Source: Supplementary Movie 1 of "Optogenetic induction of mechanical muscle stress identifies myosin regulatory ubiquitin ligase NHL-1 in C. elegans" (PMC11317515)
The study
The authors use light to act on body wall muscle in living C. elegans and study how muscle keeps its proteins in order under mechanical stress. The transgenic worms express a channelrhodopsin-2 variant, ChR2(C128S;H134R), from the myo-3 promoter in body wall muscle. This light-gated channel closes slowly and works only if the worms are given its cofactor, all-trans retinal (ATR).

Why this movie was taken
It is part of the basic description of the light-controlled strain. Several transgenic worms given ATR are filmed together on an agar plate and exposed to a single 5-s pulse of blue light. The paper's experiments generally use hermaphrodites on the first day of adulthood. Single panel, greyscale; the methods describe bright-field movies on a zoom microscope with a monochrome camera. There is no fluorescent marker. The clock at lower right runs from 0 to 30.432, apparently in seconds (unit not printed). The pulse's start time is not stated, and no scale bar is visible in the frames seen.

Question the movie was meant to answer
Does a single blue light pulse change the worms' shape, movement or anything else visible, and if so, how and when?

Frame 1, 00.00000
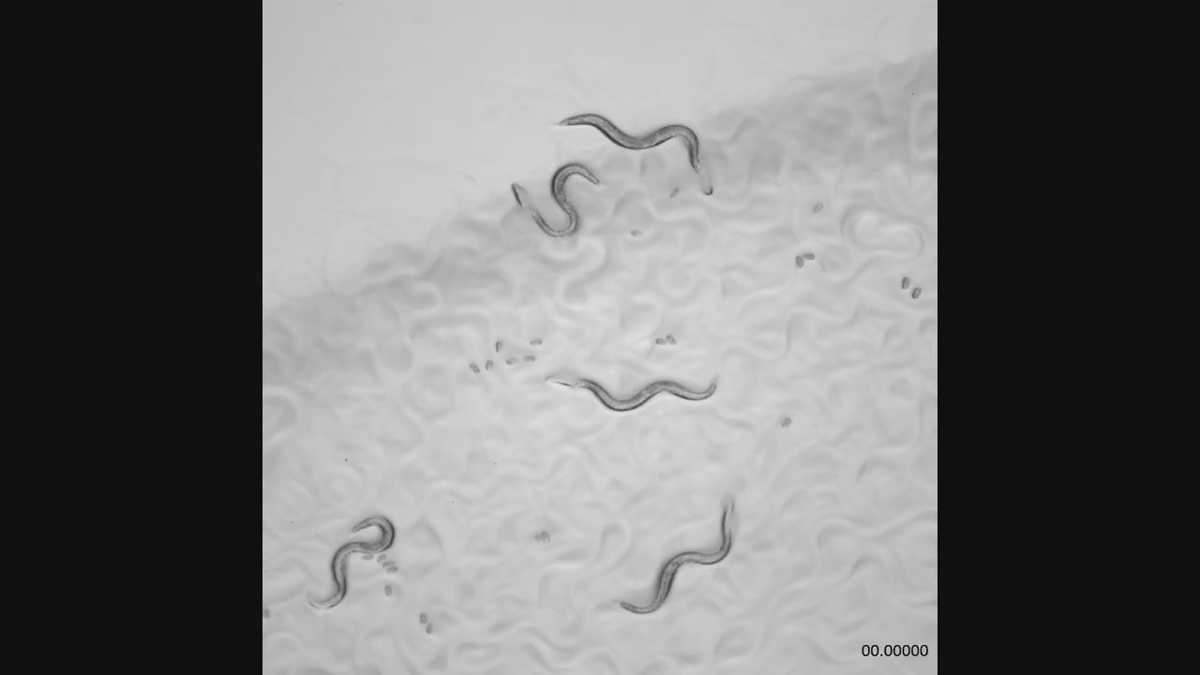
Five *C. elegans* lie on or at the edge of a bacterial lawn, and their body wall muscle appears to be under normal nervous control. That muscle runs the length of the animal in four quadrants, anchored through the epidermis to the cuticle and working against pressurised internal fluid. Motor neurons normally excite one side while inhibiting the other, so dorsal and ventral muscles shorten in alternation and bends travel along the body.

Each worm's smooth alternating bends fit this pattern, with deeper curves in two animals, perhaps during turns. One still frame cannot show movement, but the sinuous tracks pressed into the lawn record earlier crawling. Scattered oval eggs show that egg-laying hermaphrodites have been here, though not which worm laid them or when.

The experiment will bypass the motor neurons. With ATR bound, ChR2(C128S;H134R) in the muscle membrane should admit cations under blue light, depolarising the cells and opening voltage-gated calcium channels to drive contraction. If all quadrants contract together, bending should give way to whole-body shortening and paralysis, and the slow-closing channel could prolong this beyond the 5-s pulse. No animal looks obviously contracted now, so these relaxed lengths and bent postures provide the baseline.

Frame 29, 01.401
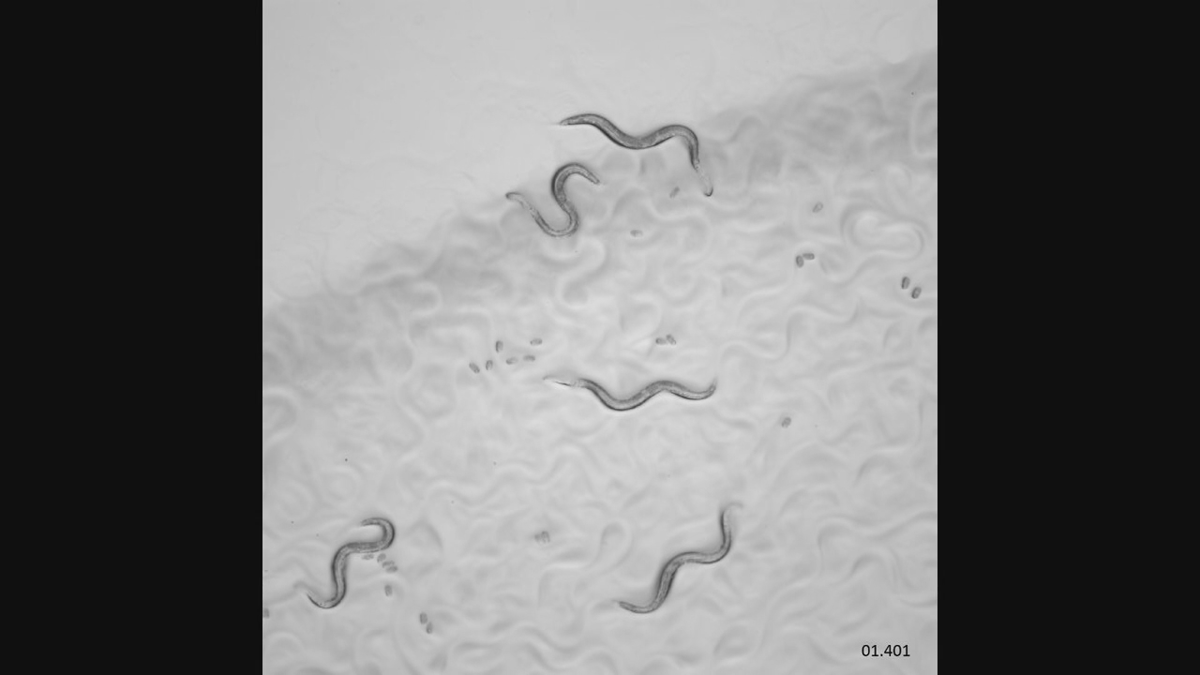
Body wall muscle still seems to be under nervous control: the worms make small, independent movements, with no shared shortening or straightening. The worm beside the egg cluster slides a short way along its own curve. One end advances and curls while the other draws in, and its main bends stay almost fixed on the agar. That fits a bending wave passing back along the body about as fast as the animal moves.

In the coiled worm at the lawn edge, the lowest worm on the lawn and the uppermost worm, mainly one tip swings sideways while the rest of the body holds its posture. The uppermost worm's pale tip straightens by about 0.4 s and hooks back by 1.4, with a dark spot at its end in the hooked positions. These tips are probably heads, whose muscles are controlled finely enough to probe sideways without whole-body crawling. Only the central worm barely moves, perhaps because well-fed animals often dwell on food.

If ChR2 were strongly depolarising all the muscle, these local movements should give way to contraction in every animal. There is no sign of that yet, so this interval extends the baseline, though it cannot fix when the light comes on.

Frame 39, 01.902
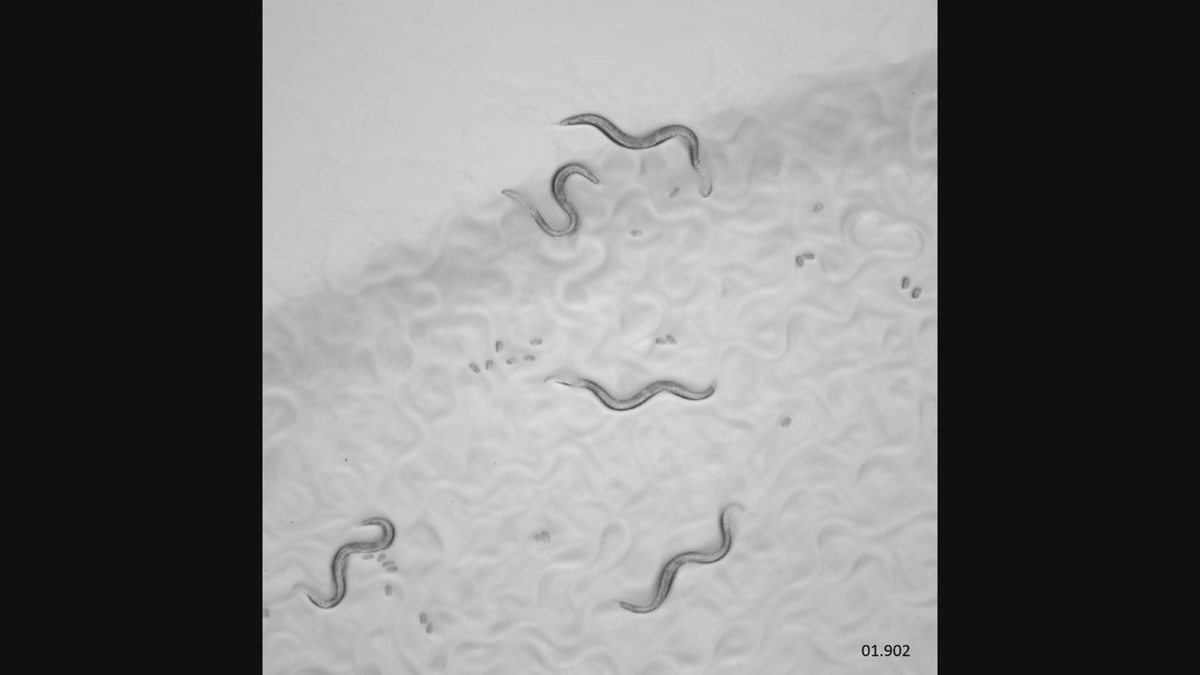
The body wall muscle still shows no shared contraction: over this half second all five worms keep their length and their established bends. What movement remains is local. The tip of the coiled worm at the lawn edge extends slightly outward, and the upper tip of the lower worm away from the egg cluster curls a little further, continuing the probable head probing seen earlier. The worm beside the eggs, which had been sliding along its curve, now barely moves, so it may have paused.

Stillness alone is not evidence of ChR2 activation. Strong depolarisation of all four muscle quadrants should shorten the animals, whereas a brief pause on food needs only weak drive from the locomotor circuit. Either the light is not yet on or its effect is still too small to see; these frames cannot distinguish the two.

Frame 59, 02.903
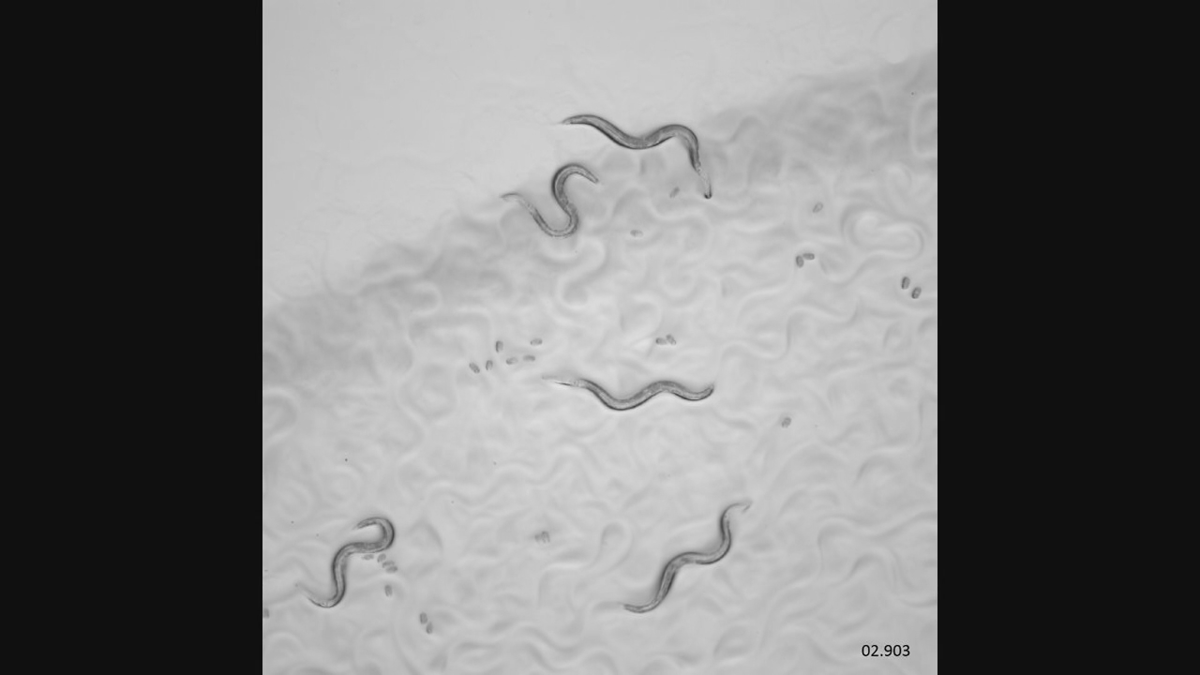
Motor neurons still appear to drive the body wall muscle, and no contraction is shared across the animals. The lower worm away from the eggs now creeps along its own curve: its upper tip uncurls and reaches forward while the opposite end draws in by a similar small distance, so the body shifts without clearly shortening. This supports the upper tip being the head, with weak forward crawling added to its probing, although slow movement alone cannot exclude reversal.

The worm beside the eggs, after its pause, slides back: from about 2.1 s the end it had drawn in extends again by roughly 3% of body length. A change of direction this quick shows the locomotor circuit still choosing between forward and backward movement.

The coiled worm at the lawn edge flexes its thin outer tip back and forth while its deep bends stay put, and the uppermost worm's pale tip sharpens into a hook. Such local control requires some muscles to relax as others shorten, which strong ChR2 depolarisation of all quadrants should override. The central worm barely shifts and keeps its length, probably dwelling on food. The baseline therefore extends to about 2.9 s, with no visible light response.

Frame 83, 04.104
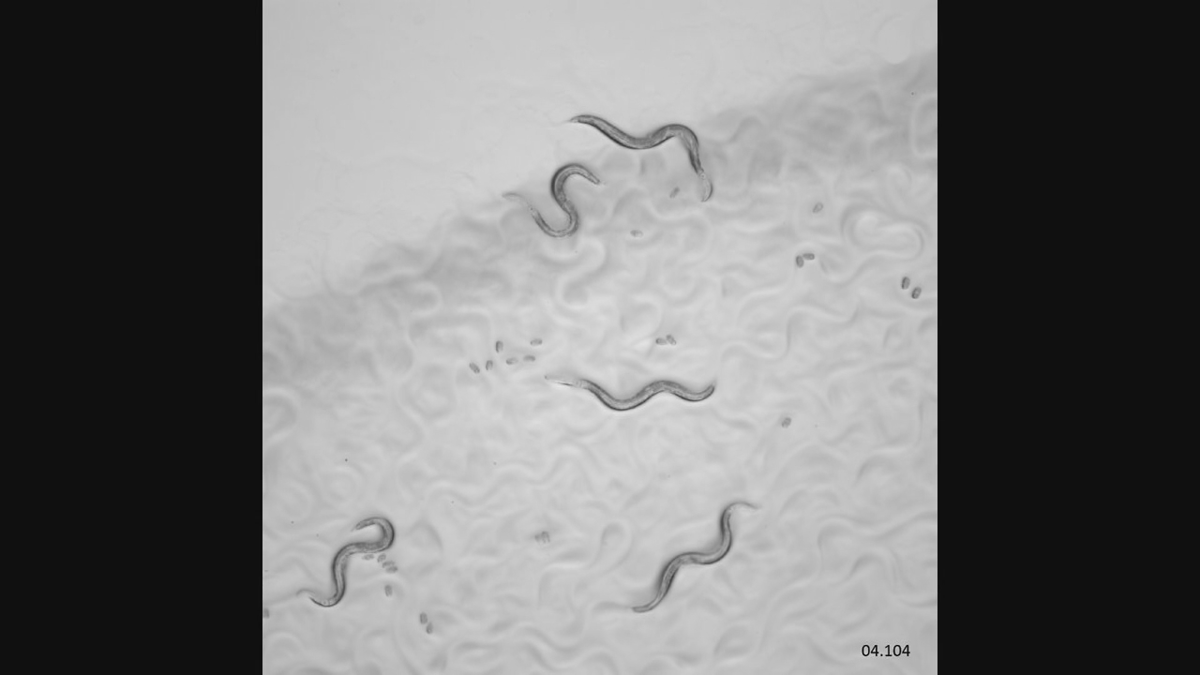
Motor neurons still coordinate the body wall muscle, and at least two worms crawl slowly along their own curves without shortening. In the uppermost worm, the end off the lawn draws inward while the pale opposite end, on the bacteria, swings sideways from a sharply hooked tip into a smooth arc. That end is probably the head leading weak forward crawling, since the pharynx region looks clearer than the granule-filled intestine, though tails can look pale too. The lower worm away from the eggs keeps creeping the same way, its upper tip advancing as the other end follows.

The coiled worm's outer tip curls down and then relaxes again while its deep bends stay put, so opposing muscles there still alternate. The other two worms mainly shift their thin tips. Such varied movements argue against strong ChR2-driven contraction up to about 4.1 s, but cannot show whether the light has just come on.

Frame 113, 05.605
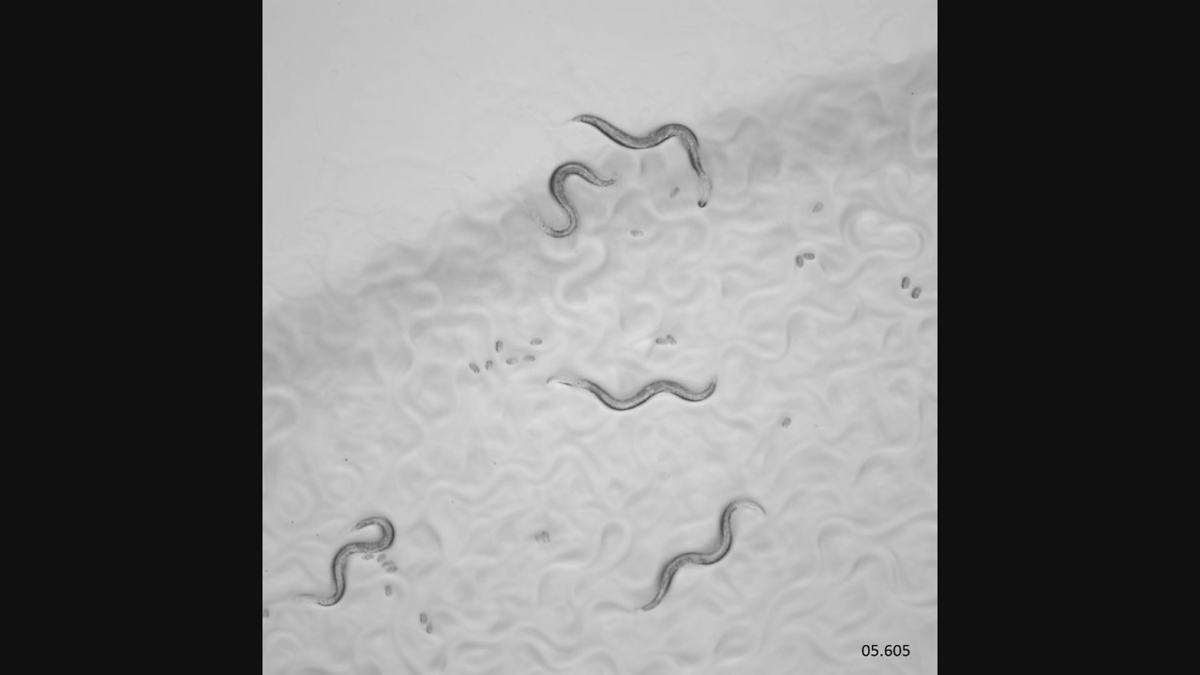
Motor neurons still direct the body wall muscle, and the clearest change is that the coiled worm at the lawn edge now crawls along its own S-shaped track. Its inner, narrowing tip advances while the pale outer end draws in and the main bends stay in place. If the outer end is the head, as its earlier probing suggested, this is a short reversal away from the lawn edge, with the bending wave running from tail to head. The opposite polarity would make it forward crawling and would undermine that earlier head assignment.

The uppermost worm's probable head straightens and reaches slightly farther, then hooks. From about 5.0 s the dark spot is back at its tip, as it was during hooked postures near 0, 1.4 and 2.6 to 3.3 s. A mark that comes and goes with the swing is probably the nose tilting against the agar rather than a structure. The lower worm away from the eggs keeps creeping forward with small tip swings, the worm beside the eggs straightens its pale, probably head, tip, and the central worm barely shifts.

One animal's retracting end is therefore not ChR2-driven shortening, because its other end advances. No contraction is shared by about 5.6 s.

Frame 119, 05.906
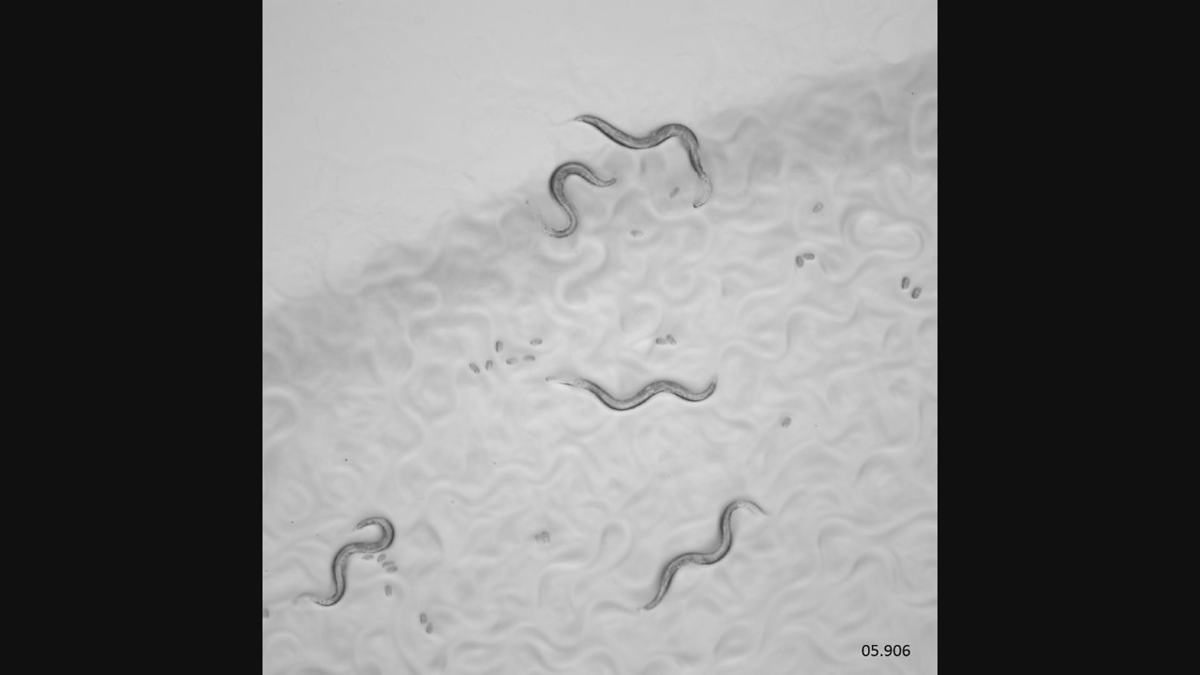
Motor neurons still appear to control the body wall muscle: over these 0.3 s all five worms keep their length and main bends, and the only clear change is local. The uppermost worm's probable head swings slightly sideways, and the dark spot at its tip shrinks and fades in the same movement. A spot that disappears as the tip moves is more likely a passing optical effect of a tilted or lifted nose than a fixed structure, which supports the earlier guess. The swing also suggests that muscles on opposite sides of this end can still be controlled separately.

The coiled worm and the lower worm away from the eggs shift too little to show whether their crawling continues, so the coiled worm's head remains unsettled. Strong ChR2 depolarisation should shorten every animal, and none shortens by 5.9 s. So short a quiet spell cannot exclude light that has only just come on.

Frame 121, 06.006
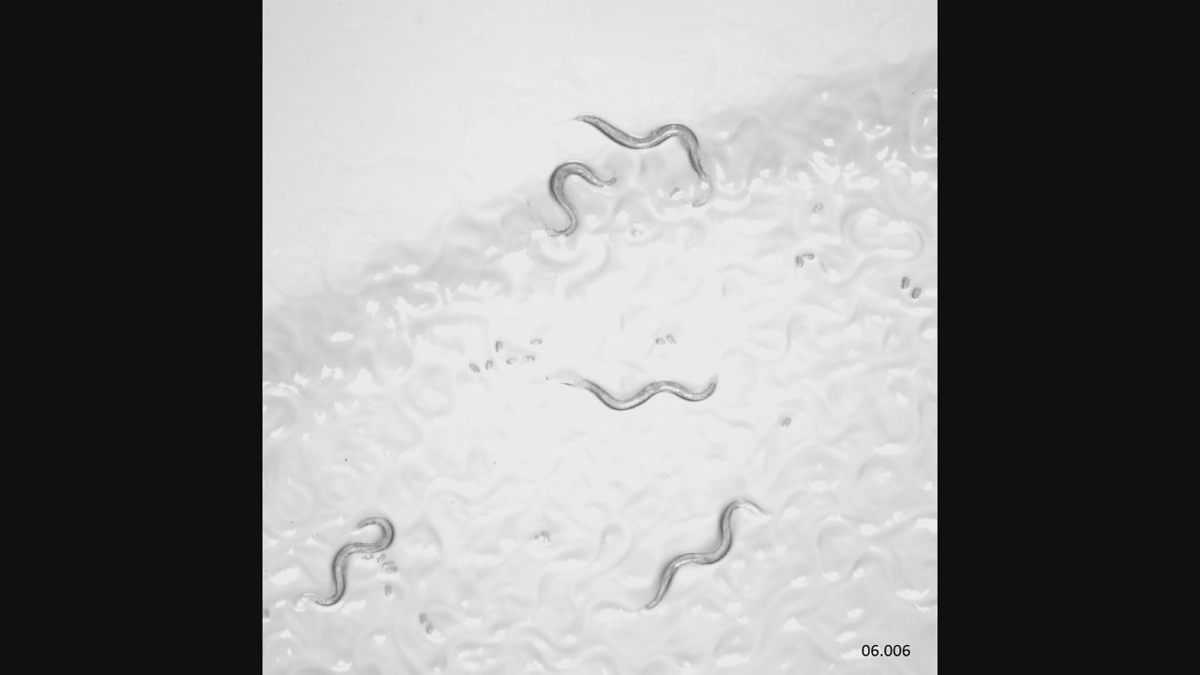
The blue pulse has probably just begun, so ChR2 in the body wall muscle should now be opening, but no worm has yet contracted. The whole field brightens abruptly between 5.906 and 6.006, with glare from the lawn surface, as expected if an extra lamp came on. The worms look paler only because of this added light. If this is the 5-s pulse, it should last until about 11 s, and the earlier movements become a true pre-light baseline.

All five animals keep their length, main bends and tip positions. The muscle has had at most about 0.1 s of light. Channels open within milliseconds to tens of milliseconds in other work, but the membrane must then depolarise, calcium must rise and the sarcomeres must pull against the cuticle and internal pressure. A short lag is therefore plausible, and the unchanged shape does not argue against activation. Shortening in every animal over the next frames would support it.

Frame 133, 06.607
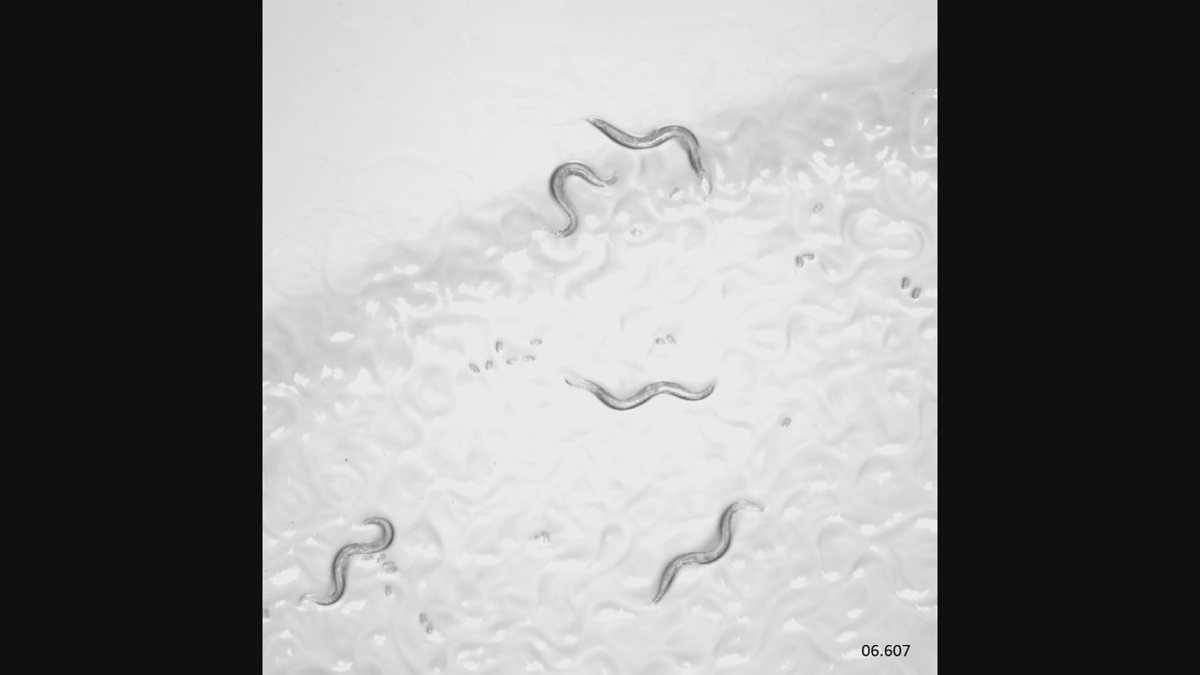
The body wall muscle now begins the shared contraction expected from ChR2. The central worm shows the timing best: its long thin tip is almost still at 6.1 s, starts to draw in near 6.2, moves fastest to about 6.4 and then slows, while its other end stays almost fixed. It loses about a tenth of its length. The uppermost worm and the lower worm away from the eggs pull in at both ends, which crawling along a track cannot explain. The coiled worm draws in its pale outer end over the same half second while its inner end stays put, so its earlier crawling, in which one end advanced as the other retracted, has turned into shortening. The worm beside the eggs draws in its upper end too, though glare hides its other tip.

The lag of roughly 0.2 s after the brightening probably covers depolarisation, calcium entry and force building against the cuticle. The main bends persist, as if both sides shorten together and add tension without erasing the existing posture. Escape from blue light, sensed through LITE-1 in other work, should instead make one end advance. This supports the brightening as pulse onset, although no ATR-free control is shown.

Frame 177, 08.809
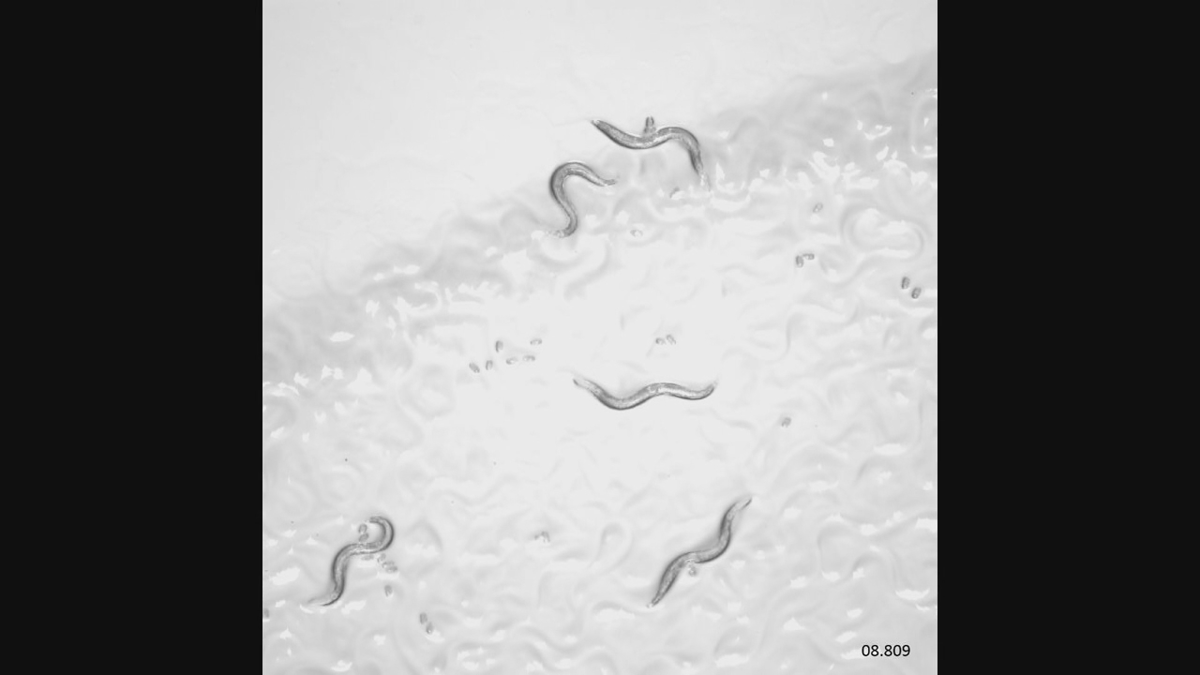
Strong muscle activation now empties part of the uterus. The worm beside the egg cluster goes first: one egg emerges from mid-body at about 7.1 s, only 1.1 s after the light came on, and a second by 7.2. The uppermost worm follows between 7.3 and 7.4 s, its egg mass projecting further by 7.6, and the lower worm away from the eggs by 7.9 s. The eggs emerge where the vulva lies, identifying these three as egg-laying hermaphrodites.

Body wall contraction probably raises internal pressure and squeezes the uterus. However, the myo-3 promoter is also active in vulval muscle in other work, so ChR2 may open the vulva directly; the movie cannot separate these routes. Release in three animals within about 0.8 s argues against coincidental spontaneous laying.

Contraction deepens rather than fades. Thin tips draw in further, most clearly in the central worm, and the lower worm's hooked head swings slowly open into line with the body by about 8.4 s. That end straightens while the main bends further back persist, perhaps because the narrow head is held less firmly by the agar. The central and coiled worms release no visible eggs, perhaps because they held fewer ready eggs or responded more weakly.

